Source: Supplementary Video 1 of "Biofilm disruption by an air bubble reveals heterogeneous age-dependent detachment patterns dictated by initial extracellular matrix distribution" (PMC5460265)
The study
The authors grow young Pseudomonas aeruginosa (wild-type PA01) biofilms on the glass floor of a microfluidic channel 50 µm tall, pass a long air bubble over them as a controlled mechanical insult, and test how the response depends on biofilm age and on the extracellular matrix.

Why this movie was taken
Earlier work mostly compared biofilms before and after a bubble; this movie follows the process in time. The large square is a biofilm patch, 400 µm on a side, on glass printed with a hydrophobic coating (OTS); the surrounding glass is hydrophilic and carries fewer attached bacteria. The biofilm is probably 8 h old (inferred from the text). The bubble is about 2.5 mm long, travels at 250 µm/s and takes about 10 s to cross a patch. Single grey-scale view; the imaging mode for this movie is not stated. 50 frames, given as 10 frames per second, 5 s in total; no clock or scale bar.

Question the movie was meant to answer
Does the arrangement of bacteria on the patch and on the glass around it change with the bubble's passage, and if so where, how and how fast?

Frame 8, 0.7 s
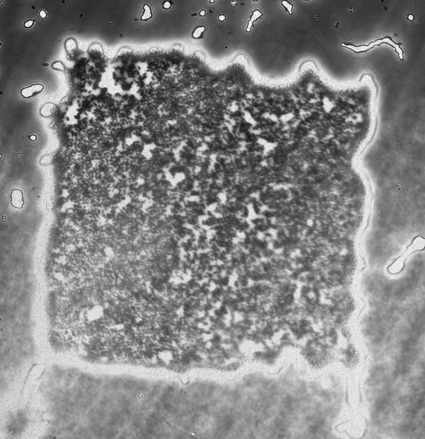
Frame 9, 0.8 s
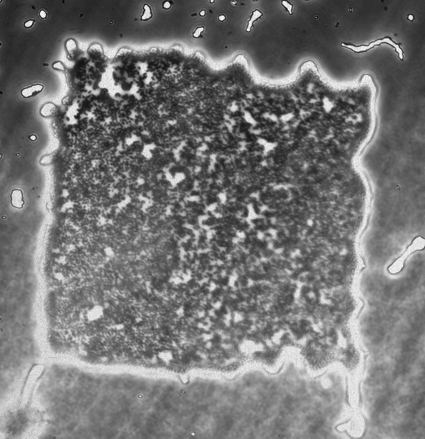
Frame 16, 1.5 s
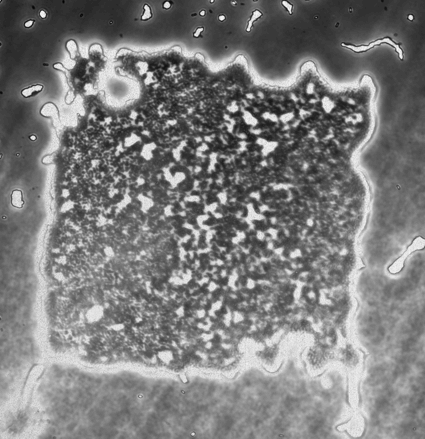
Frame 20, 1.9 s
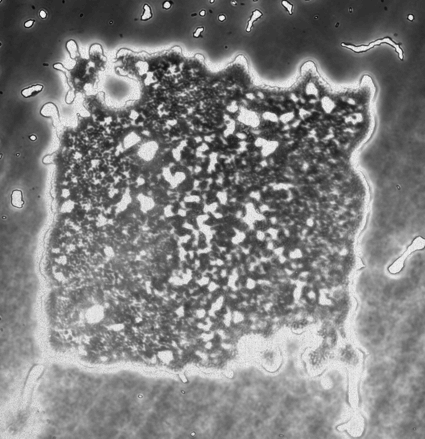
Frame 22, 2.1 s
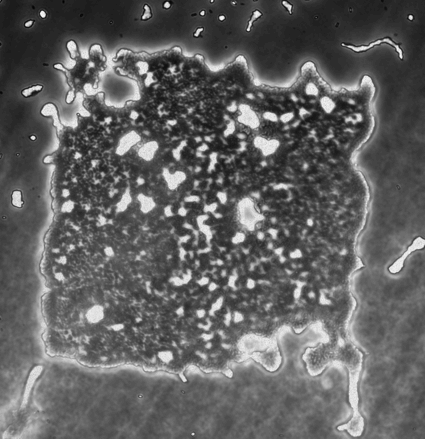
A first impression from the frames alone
The resistant lower-left biofilm is a block with nearly straight edges. Seen: from about 0.5 s the finer-textured lower left ends along a roughly straight line beside the torn centre, and less sharply along a line below the upper left. The line survives until the block perforates late, and holes in the centre stop close to it. A spontaneous instability or random cell packing would not be expected to draw straight, near-perpendicular edges. Inference: cells here may sit on a differently printed coating, share a growth or deposition history, or lie under a separate compartment of liquid film. This would make the order of failure pre-patterned. An image-tile or processing seam is the main dull alternative.

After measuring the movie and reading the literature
A slow-to-open biofilm corner, not a sharp block
In one bacterial patch filmed after an air bubble, the lower-left part opened later than the rest, but its straight side is only about 75 µm long and is already visible in the first frame as a change in texture; what causes it was not tested in the movie.

What could not be tested comes first: there is one movie of one patch, with no image before the bubble, no matrix stain and no coating map. The cause of the late corner is therefore open.

When a long bubble passes, a very thin liquid film stays over the biofilm, dries and ruptures; receding contact lines sweep cells into ridges. The first reader saw a resistant lower-left block with nearly straight edges.

The delay is real in this patch. At frame 36 about 9% of the block had opened against 48% of the centre. All 9 block tiles lie in the late half, and none of 288 overlapping windows of the same size opened as late. Other outer regions are late too, less strongly.

The edges are partly as described. The side edge is straight for about 60 pixels, roughly 75 µm, and is present from frame 1; above and below, it wanders by tens of pixels. A weaker upper edge is roughly perpendicular. In coarse texture the side edge has many equals (10 of the 12 strongest in frame 1, itself included) and is no stronger than random fields give (p 0.38-0.90). In fine texture it is borderline (p 0.07 in frame 9) and stands alone by frame 16. So chance is not excluded as its origin, and neither is a pre-pattern. A codec seam is unlikely: no pixel grid, and hole rims stop near the line; the glass seam test was too weak to count.

Frame-1 texture goes with the order of opening. Coarse tiles open early or fine tiles late in 46 of 56 cases (rho 0.75); in the map, rho with opening time is -0.77. Adding the block to texture explains 1% more variance. Against this, once areas already open by frame 16 are removed, agreement drops to 38 of 56, the map rho to -0.44, and the block keeps a 2.5-frame delay that texture does not explain. Part of the link is simply that visible gaps widen first. Frame 1 may record cells, matrix, coating or film thickness.

The paper already gives rupture in voids and matrix-rich strongholds. It does not mention the block; Fig. 3b is cropped from the early-opening centre of this movie. All main and supplementary figures were viewed. Related dewetting work concerns non-living films.

Verdict: a real late corner with a short straight edge, most likely a larger-scale case of known heterogeneity. The reader's idea that order is set early is partly supported; the named causes are untested.

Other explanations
These overlap with one another, so the figures do not add to 1.
1. A matrix-rich area acting as a stronghold (the paper's EPS mechanism), about 45%. For: holes form where EPS is low. Against: no EPS stain here; the paper gives a characteristic pattern scale of about 10 µm, while this area is over 100 µm wide. Untested.
2. Uneven or doubled printed coating, about 15%. For: two short, roughly perpendicular edges near parallel to the patch sides; the side edge stands alone in fine texture by frame 16; Fig. S2a shows that printing can be uneven, clearest in its lower left. Against: edges fade after about 60 px; coarse steps are within the random range; the paper says rearrangement is largely independent of substrate chemistry. Untested.
3. Thicker or separate compartment of liquid film, about 20%. For: leftover delay of 2.5 frames; frame 1 is already after film formation. Against: no rim seen along the line before holes reach it (by eye); leftover delay occurs along the whole left side. Untested.
4. Codec, tile or processing seam, about 3%. For: x=176, y=224 are multiples of 16. Against: no grid, steps at 170-178 and 217, and hole rims stop near the line. The glass seam test is too weak to count.
5. Focus or tilt, about 10%. Against: fine-texture energy is higher in the block than to the right (5.16 vs 4.92), opposite to blur, and the block opens late.
6. Bubble timing, about 5%. A left-to-right bubble (Fig. 2 legend) would reach the left first, opposite to what is seen; orientation of the movie is not stated.

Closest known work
PMC5460265 (source, opened): nearest. Same movie; evaporation-driven rupture in voids and EPS strongholds at about 10 µm. Left as new: only the description, in 1 patch, that a region over 100 µm wide opens later and that frame-1 texture sorts early from late tiles.
PMC9066433 (opened, passages): liquid-crystal films; states that films on patterned substrates rupture where locally thinnest, though its own thicker films ruptured at random. Same physics, no bacteria.
PMC8222397 (opened, passages): dewetting holes become square by pinning on a pillar array, while random pinning leaves holes circular; so straight edges by chance pinning get no support from it.
PMC12177940 (search result only, not opened): wettability and colloid monolayers.
Five searches gave no paper on block-wise failure of bacterial layers.

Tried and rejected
Codec-grid test: negative. Glass seam test: no step, but fails its own 1-grey control, so not counted; a row-218 blip (3.2 SD) on the left glass only lies near a visible speck, and was not pursued. Frozen-block test: negative. Frame-1 brightness as predictor: rho 0.07, p 0.51; fine texture: rho -0.17, p 0.26. Texture orientation: coherence <=0.14 in the block, no distinct domain. Local-SD map: no clean rectangle by eye. Limits: the hole mask scores ridges as unopened, capping opened fractions near 0.5-0.7; neighbouring tiles are not independent, so tile p-values are too small; block limits were chosen after seeing the movie. My first report called the edge simply unexceptional; the fine-texture count in a check goes against that and it is narrowed here.

